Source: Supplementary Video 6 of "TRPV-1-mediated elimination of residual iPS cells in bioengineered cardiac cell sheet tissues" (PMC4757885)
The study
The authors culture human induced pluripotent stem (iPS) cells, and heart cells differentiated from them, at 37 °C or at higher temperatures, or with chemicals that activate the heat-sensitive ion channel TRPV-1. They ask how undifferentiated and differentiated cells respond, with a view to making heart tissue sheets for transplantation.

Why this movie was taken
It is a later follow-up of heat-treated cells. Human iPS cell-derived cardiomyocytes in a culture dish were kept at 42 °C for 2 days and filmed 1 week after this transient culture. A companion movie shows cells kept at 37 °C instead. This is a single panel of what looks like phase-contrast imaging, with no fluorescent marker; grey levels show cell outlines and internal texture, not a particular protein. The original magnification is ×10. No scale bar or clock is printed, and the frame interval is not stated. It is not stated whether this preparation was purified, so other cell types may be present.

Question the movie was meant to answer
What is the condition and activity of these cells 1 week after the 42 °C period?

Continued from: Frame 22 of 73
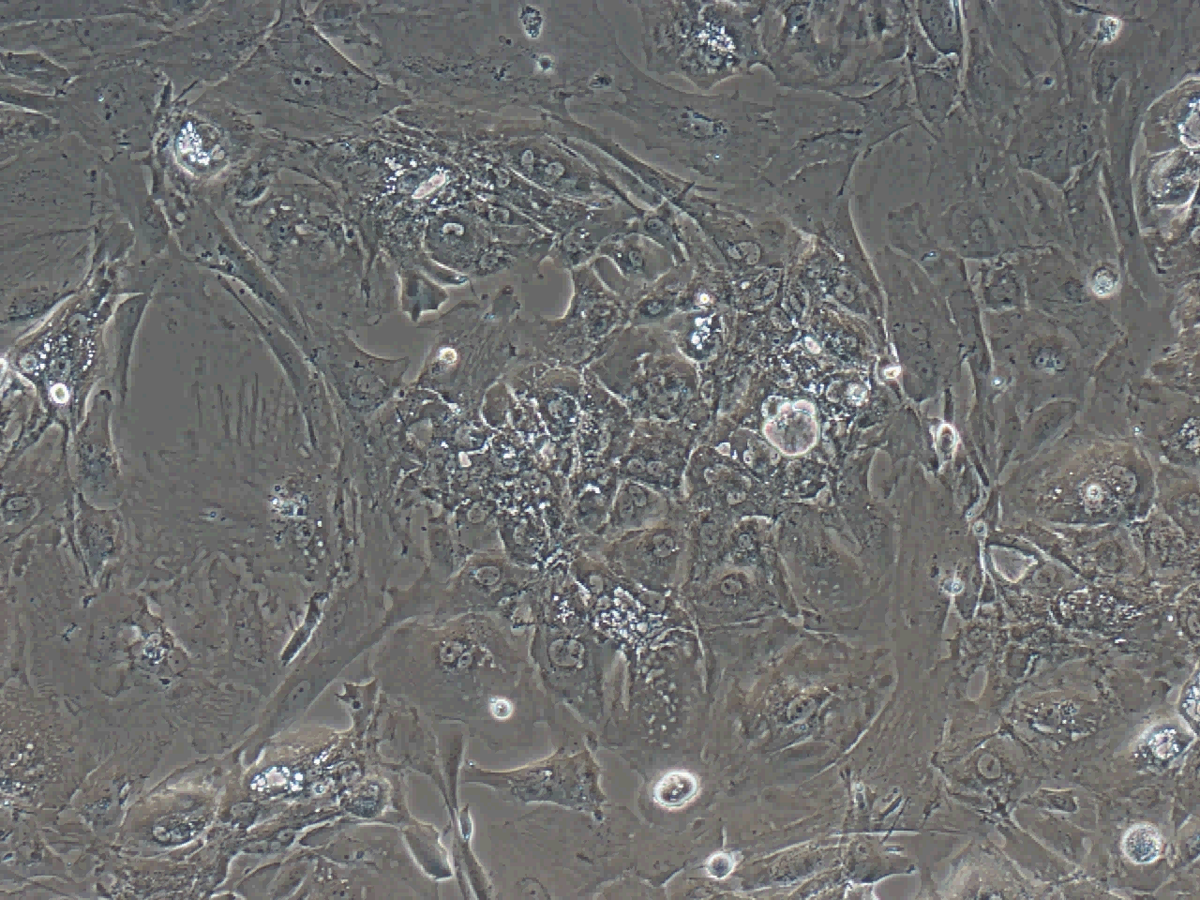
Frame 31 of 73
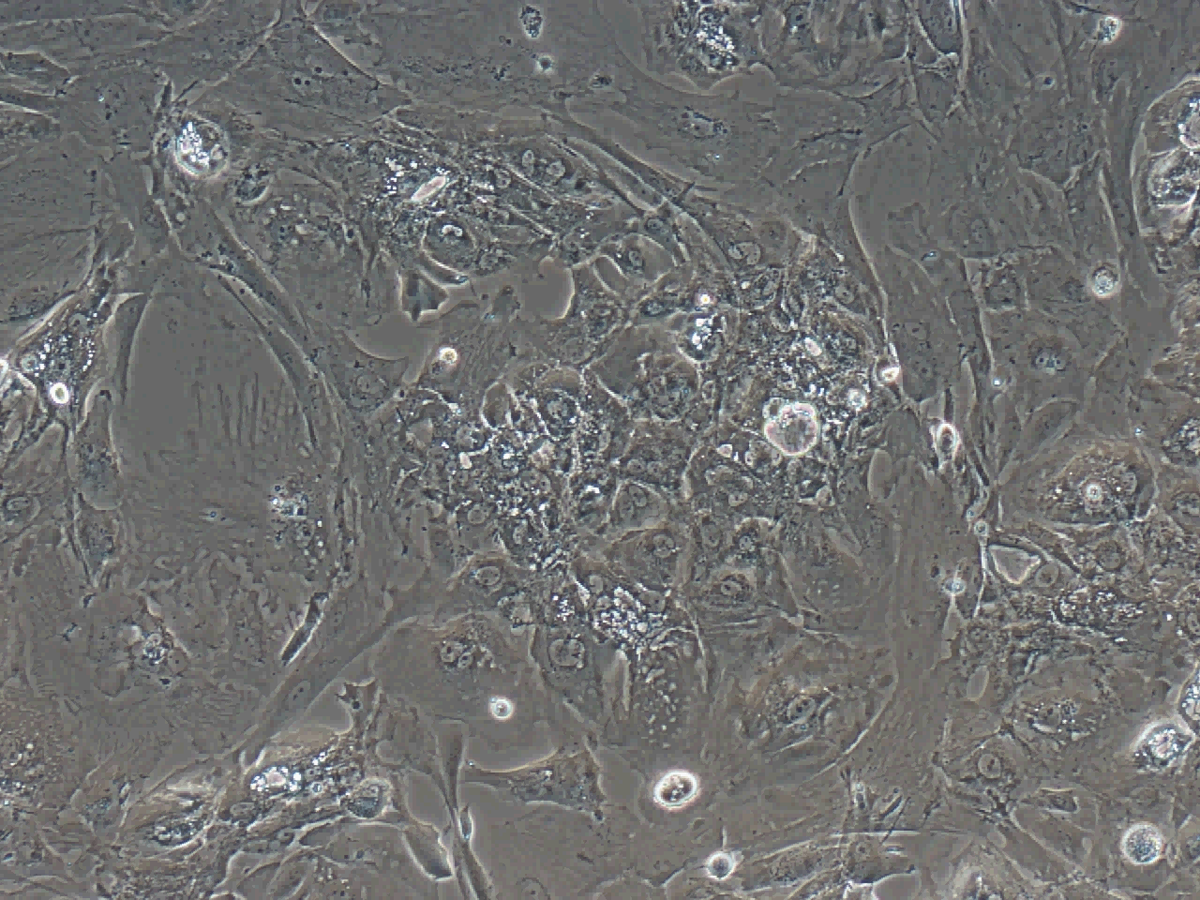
The cells rest through frame 29, begin a third contraction at frame 30 and are close to fully shortened by frame 31. During the pause the large granular cell above the triangular gap keeps its smooth border; in cardiomyocytes, low cytosolic calcium at this stage leaves the sarcomeres relaxed while the membrane drifts toward threshold.

By frame 31 the gap has widened, the strands below it have drawn together, and the round nucleus beside it stands out as it is pulled along. The granular cell beneath shifts as in the second beat. The central patch moves at the same time, and its lobed rounded cell loses its resting notch and looks rounder on top, as at frame 19. The granule-filled cell far to the left also shifts. The image refreshes in this frame, but the displacements match the earlier pulls. This onset comes about 12 frames after the second, close to the first interval, so pacing looks fairly regular. The broad cell with stress-fibre-like streaks stays put.

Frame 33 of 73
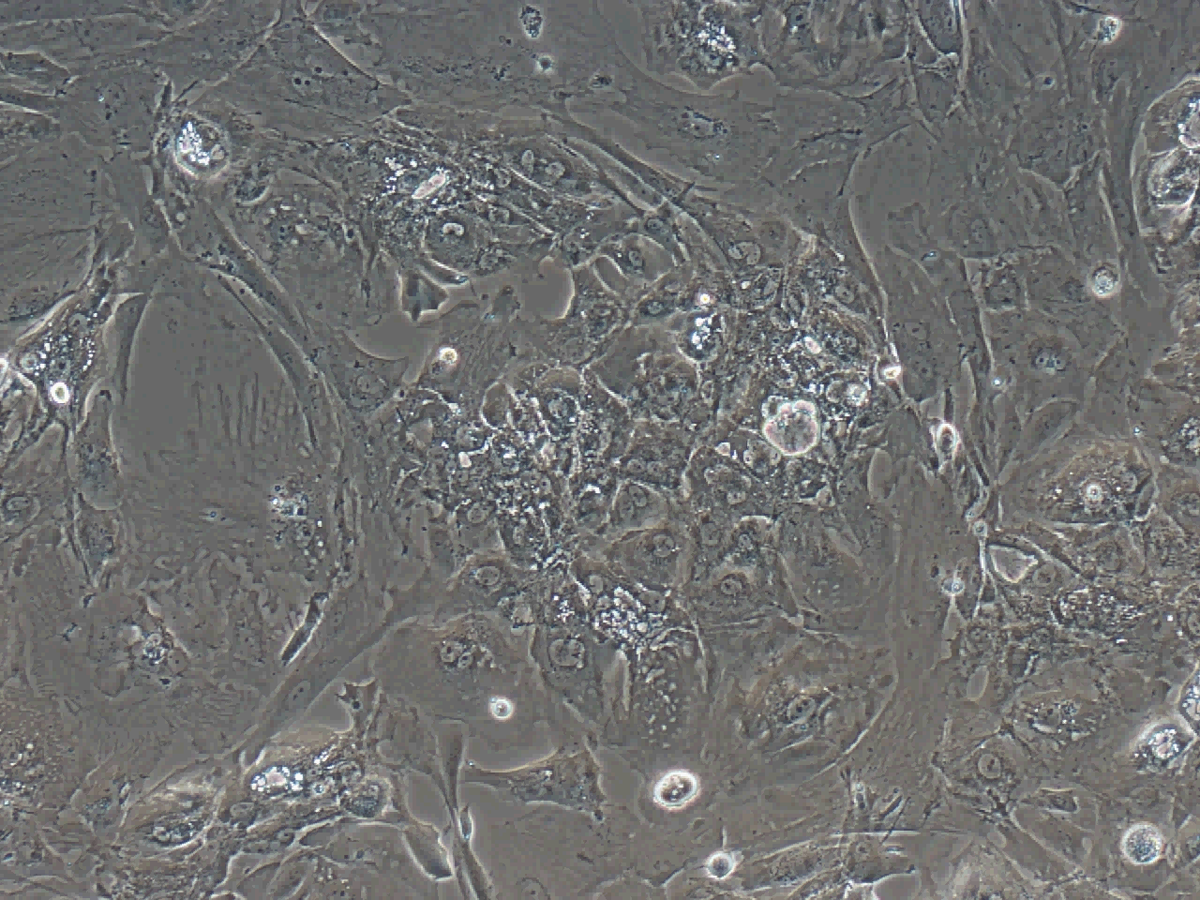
The cells release their third contraction, with calcium probably falling and myosin letting go of actin. By frame 32 most groups have given back about half of their pull, and by frame 33 only about a tenth remains. The triangular gap narrows again, the strands beneath it splay, and the granular cell below settles back into its resting oval. In the central patch, the lobed rounded cell's notch returns as its neighbours relax.

The large granular cell above the gap lags again: its far edge is most drawn in at frame 32, and the dark crease beside its nucleus is still there at frame 33. This has followed all three beats, so the delay is a property of this cell or its attachments. In other iPS-derived cardiomyocyte sheets, relaxation also travels across the sheet and does not occur everywhere at once (PMC7511828). Onsets near frames 5, 18 and 30 are 12 to 13 frames apart, which suits intrinsic pacing. The broad cell with stress-fibre-like streaks stays still.

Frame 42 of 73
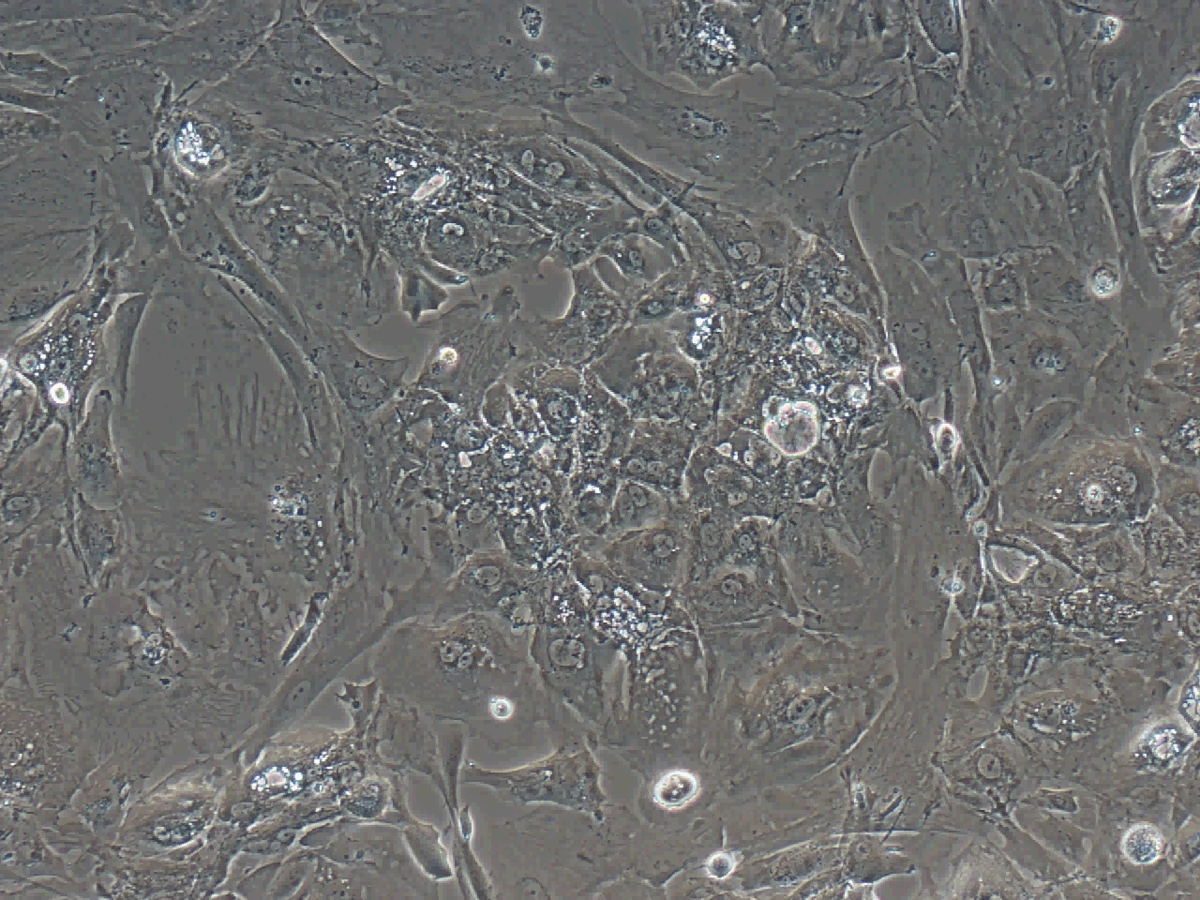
The probable cardiomyocytes finish their third relaxation, rest, and then begin a fourth contraction. The large granular cell above the triangular gap, the last to recover, loses its crease by frame 34, and its even border and oval nucleus return. From about frame 35 to 41 the whole sheet barely moves. At frame 42 the gap starts to widen, the round nucleus beside it becomes more distinct, and the central patch and the granular cells near the lower-left edge shift together, by about a quarter to a third of a full pull.

As in the second beat, the cells stay pulled in for only two or three frames and the pause is much longer. Such consistent release suggests effective calcium removal and crossbridge detachment after each beat, with no sign of cells locked in contracture, though calcium itself is unseen. The new onset is again about 12 frames after the last, as expected of a steady pacemaker. The broad cell with stress-fibre-like streaks remains still, so activity is confined to part of this mixed-looking culture.

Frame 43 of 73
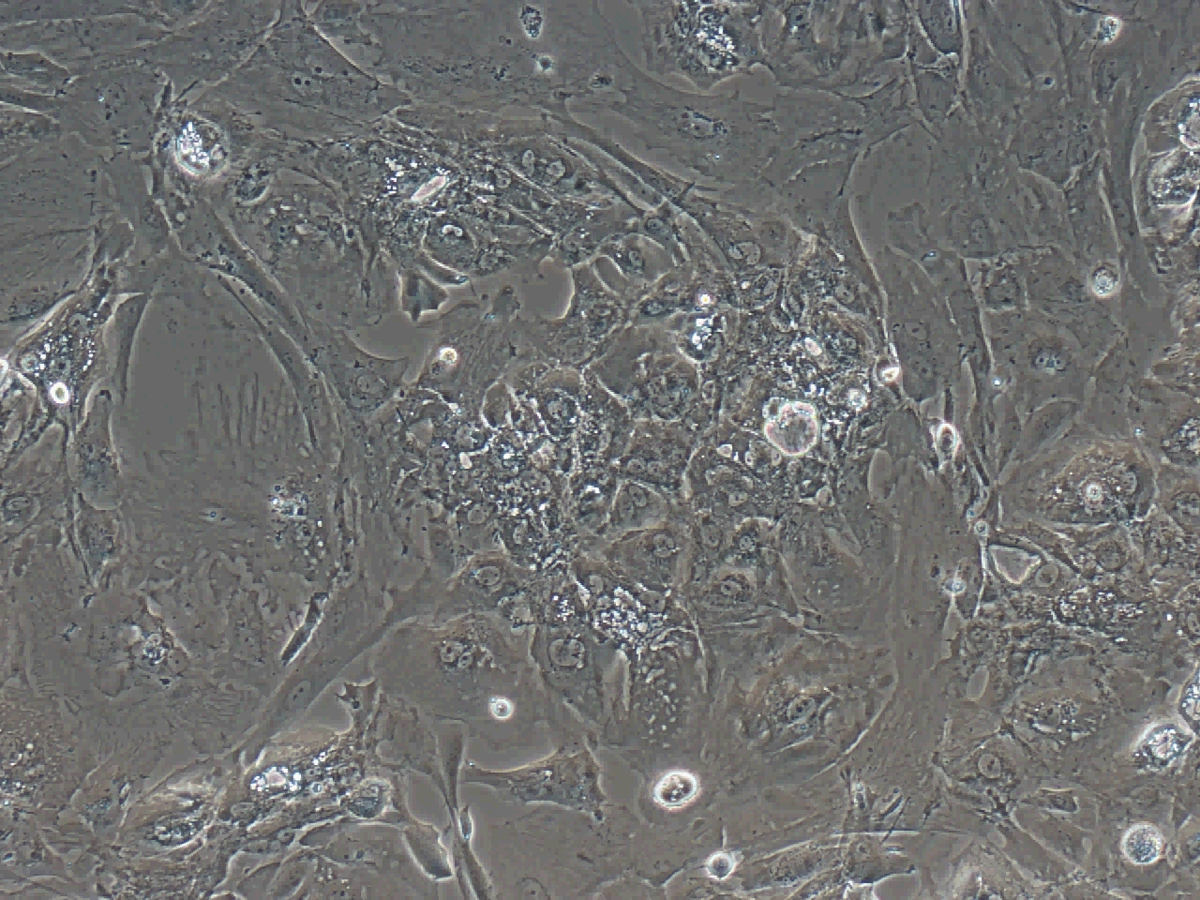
The fourth contraction reaches its full extent. The triangular gap is widened, the strands below it are drawn together, and the round nucleus beside it is sharply outlined and pulled toward the granular cells. The large granular cell above the gap looks coarser, its granules gathered around the nucleus. In the central patch the lobed rounded cell is pushed rounder along its top, and the groups above the patch and near the lower-left edge are also close to their greatest displacement.

This repeats frames 19 and 31, each 12 frames apart, in the same cells and along the same directions. Such even spacing is what a pacemaker rhythm would give: the membrane drifts to threshold, calcium is released and the sarcomeres shorten by a similar amount each time. The broad cell with stress-fibre-like streaks does not move, which separates true shortening from any change of the whole image.

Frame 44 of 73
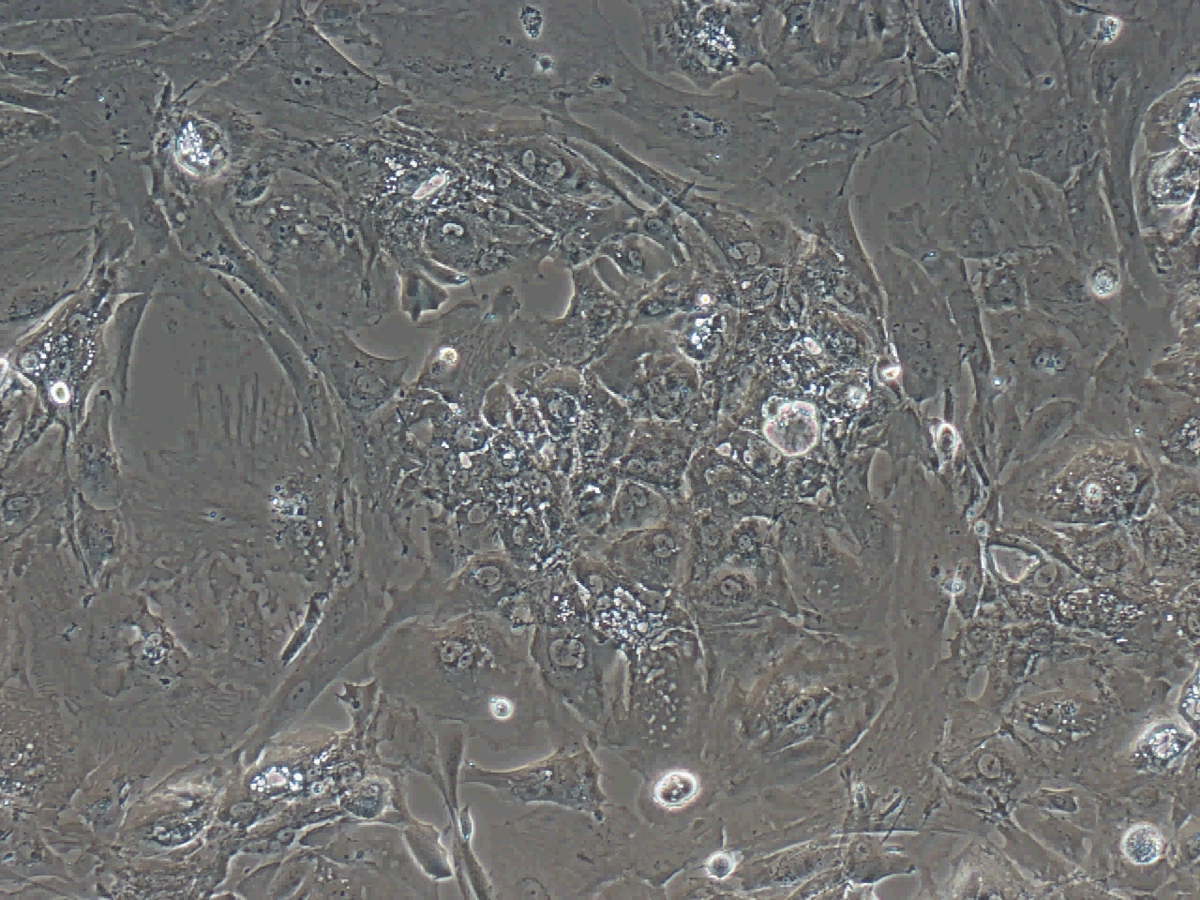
The sheet begins to release its fourth contraction, probably as the sarcoplasmic reticulum takes calcium back up. Around the triangular gap the strands below splay again, the gap narrows and the granular cell beneath returns toward its resting oval; these cells have given up more than half of their pull. In the central patch the movement falls by a similar share, and the lobed rounded cell's resting notch reappears. The patch and gap therefore relax together, consistent with coupling.

The large granular cell above the gap is still near its greatest shortening, with a dark crease beside its nucleus, about a frame behind the others, as after every earlier beat. A delay this repeatable is unlikely to be noise. It could reflect slower contraction and relaxation in this broad cell, or its edge folding as neighbours let go. The broad cell with stress-fibre-like streaks stays still.

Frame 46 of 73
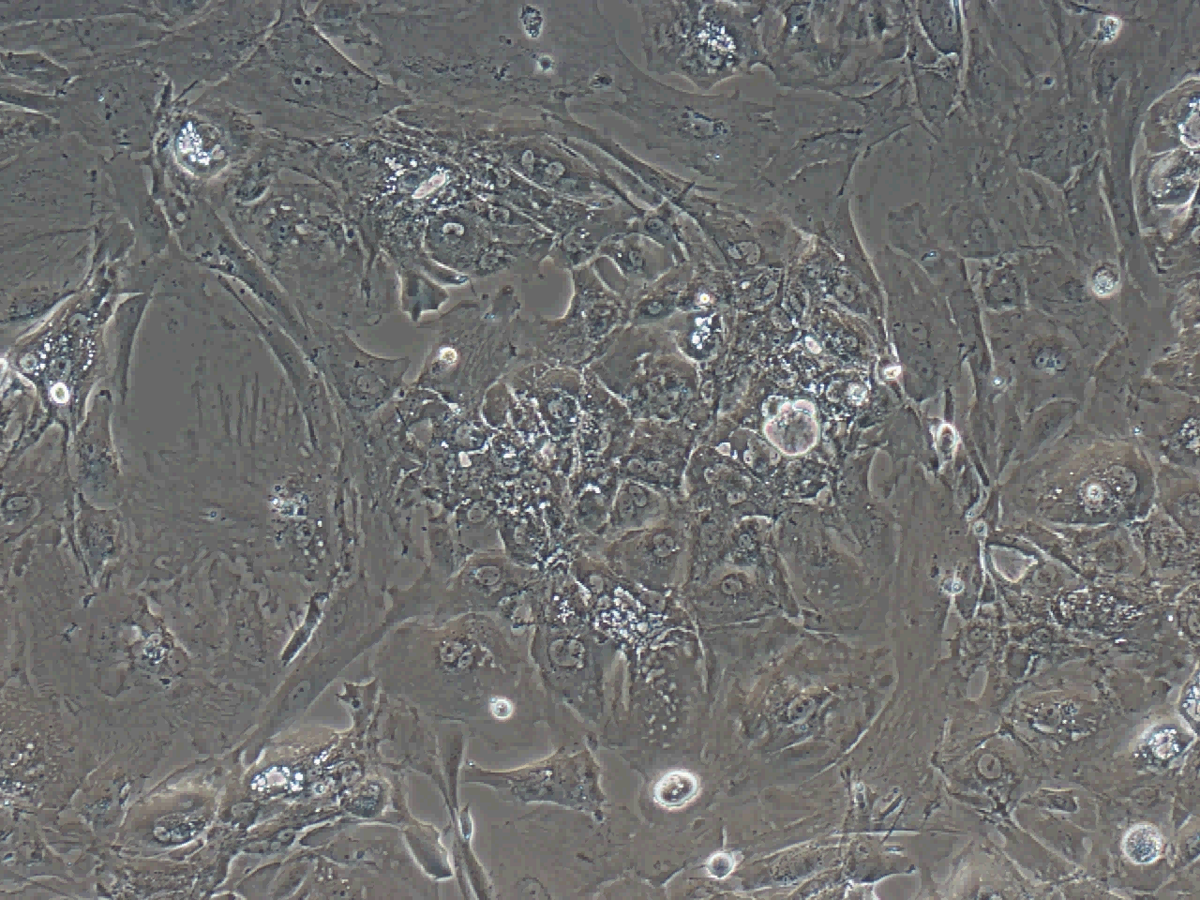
The probable cardiomyocytes are back at rest after their fourth contraction. Most of the sheet has nearly recovered by frame 45, and by frame 46 the large granular cell above the triangular gap, the last to let go, has broadened, lost its crease and regained a clear oval nucleus. The gap, the strands below it and the granular cells near the lower-left edge are in their resting positions. The central patch resets with them, so its cells share this rhythm.

The lobed rounded cell is notched along its top again, which is how it looks between beats; it is rounded only while its neighbours pull. Relaxation is as prompt as before, so calcium removal and crossbridge detachment have probably kept pace, with no sign of contracture. The broad cell with stress-fibre-like streaks remains still; its slight change in texture at frame 46 comes with an image refresh.

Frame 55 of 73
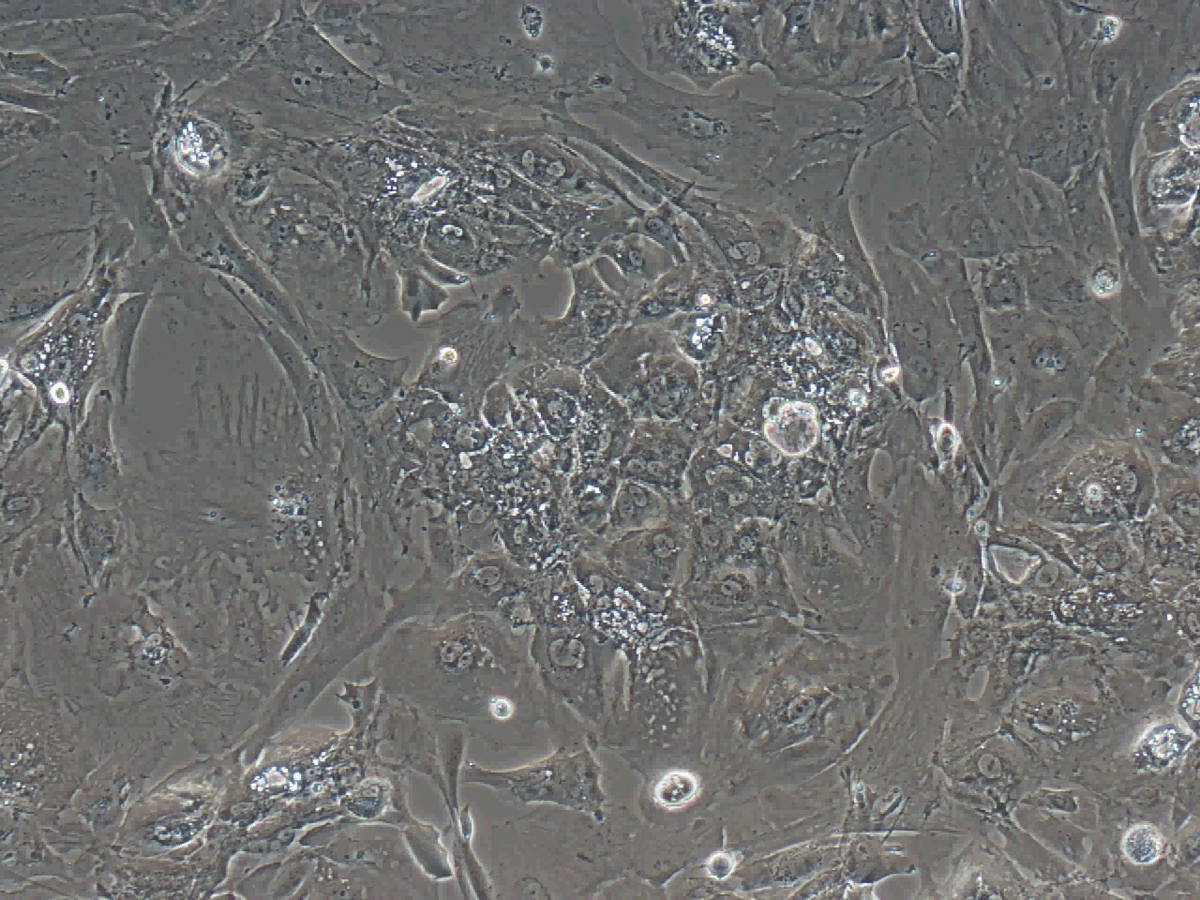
The probable cardiomyocytes rest after their fourth beat, then start a fifth contraction. They hold still through frame 53, with membrane voltage probably drifting toward threshold, stir faintly at frame 54, and are almost fully shortened by frame 55. The triangular gap widens, the strands below it draw together, the round nucleus beside it stands out, and the large granular cell above becomes coarser as its granules gather.

The central patch pulls in the same frame. Its lobed rounded cell keeps its resting notch through the pause and becomes rounder on top only now, so it is moved by its neighbours' beat and does not follow a rhythm of its own. The groups above the patch and near the lower-left edge shift too. The onset comes again about 12 frames after the last, so pacing is steady. The broad cell with stress-fibre-like streaks stays still.

